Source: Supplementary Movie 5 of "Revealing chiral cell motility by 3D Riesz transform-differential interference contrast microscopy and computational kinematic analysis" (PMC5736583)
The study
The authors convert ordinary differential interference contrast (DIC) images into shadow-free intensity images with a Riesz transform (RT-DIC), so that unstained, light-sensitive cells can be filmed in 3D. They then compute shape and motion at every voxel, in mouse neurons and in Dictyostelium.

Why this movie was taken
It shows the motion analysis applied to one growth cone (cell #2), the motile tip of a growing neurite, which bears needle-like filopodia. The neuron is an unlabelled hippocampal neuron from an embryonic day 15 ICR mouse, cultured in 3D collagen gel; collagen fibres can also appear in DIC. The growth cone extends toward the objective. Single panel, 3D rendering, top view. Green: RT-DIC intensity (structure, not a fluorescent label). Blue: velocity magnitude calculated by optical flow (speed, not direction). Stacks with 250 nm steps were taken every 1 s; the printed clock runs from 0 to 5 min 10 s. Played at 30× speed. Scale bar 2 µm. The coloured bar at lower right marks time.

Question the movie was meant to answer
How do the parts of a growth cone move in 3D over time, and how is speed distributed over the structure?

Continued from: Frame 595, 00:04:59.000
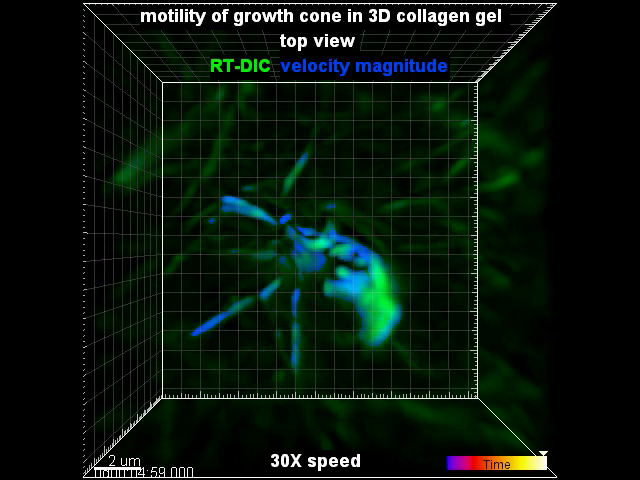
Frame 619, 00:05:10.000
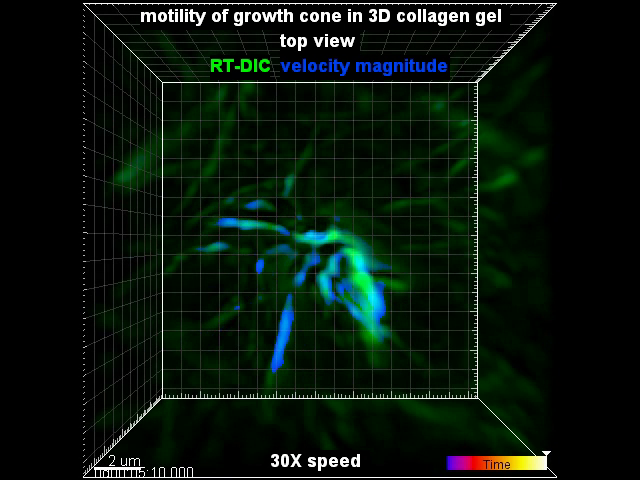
The growth cone is opening its crescent into ribs, ending the movie still remodelling rather than settling on one arm. The crescent narrows, a gap opens near its base by 5:06, and separate strands with small outer spikes are clear by 5:10. Its slow rim moves fast from about 5:06, so any hold there was brief. Web clearing between actin bundles probably contributes, though folding or tilting could too.

Opposite, the smooth rod broadens into an arched end by 5:02, then splits into a persistent rod and a shrinking side strand. The long filopodium slows, then breaks into fast patches and nearly disappears by 5:10, through thinning, disassembly or a shift in depth. Its neighbour thickens, then its tip swings nearly 1 µm toward the vacated space within about 2 s while its base moves little, strong evidence for pivoting.

The leaning filopodium's tip speeds up near 5:04, then its distal part dims to a faint trail, so its reach was not stable.

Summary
The growth cone explores the gel by continually building and dismantling protrusions. Actin bundles probably stiffen its filopodia, and branched actin probably fills its veils, but neither is labelled. At 0:00 a dense core carries a thick process, a curved arm and a long filopodium. By 0:23 broad protrusions form, then split into fingers by 0:46. The curved arm repeats this cycle, widening near 0:58 and splitting by 1:09. Activity then passes between sides: a veil spreads beside the thick process at 1:34, and a ragged sheet forms opposite at 1:54, contracting by 2:17 as an arm swings onto the place of the fading thick process. Two long filopodia appear around 3:22. The whole cone then shrinks and dims to less than half its bright area near 3:45 and largely recovers by 4:06. Two large arms form by 4:20 and are taken apart by about 4:38, when new arms appear; these join into a crescent by 4:45, which opens into ribs by 5:10. No arm dominates for long. Many sudden appearances probably involve swinging, tilting or movement through depth.

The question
The movie answers partly. Speed is uneven and shifts within seconds. Slender distal shafts, tips and ragged veils are often fast, while the core and thick process start slower (0:00). The pattern is not fixed: a veil and a nearby finger pause at 2:32 while other fingers stay fast, one filopodium is slow at 4:06 while others are fast, and the crescent's rim slows at 4:52 but is fast from 5:06. Parts bend, merge, split and sometimes pivot at the base (2:17, 3:21–3:27, 5:10). The top view cannot resolve motion toward the objective, and speed without direction cannot separate extension, retraction and sweeping. There is no numerical scale, and a thick gel strand far from the cone shows scattered velocity bursts of 1–2 s (for example 0:03, 0:47, 1:57) without measurable displacement, so single brief flashes of speed deserve caution.

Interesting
1. Veils repeatedly clear into fingers (0:37–0:46, 0:58–1:09, 3:35–3:41, 4:24–4:29), perhaps because bundled ribs outlast branched actin. The shape change is well supported, though tilting contributes; the mechanism is a guess. In sensory-neuron growth cones, lamellipodia cycle with a period near 87 s, and this lengthens under Arp2/3 inhibition (PMC4713067). Labelling Arp2/3 and fascin with LifeAct, plus acute Arp2/3 inhibition, would test whether these faster local cycles share that basis.

2. Protrusions swing about nearly stationary bases (2:17, 3:21–3:27, 5:10), which could let them search a volume without regrowing. I am confident of the pivoting but not of its cause. In other cells filopodia sweep and spin through twisting of their actin shaft; silencing myosin Va, Vb or X slows the rotation, while earlier work it cites found no effect of myosin II inhibition (PMC8960877). Tracking base and tip in 3D with these myosins silenced, with actin labelled to look for shaft rotation, would help separate active from passive swinging.

3. The cone shrinks nearly everywhere at once by about 3:45, then regrows, although neighbouring parts usually change independently. The gel strands stay steady and the same cell's side view is also low and dim, so a loss of focus is unlikely; the cause is unknown. Imaging calcium or RhoA activity together with actin and cell volume would show whether a cell-wide signal, contraction or thinning drives it, and longer recordings whether it recurs.

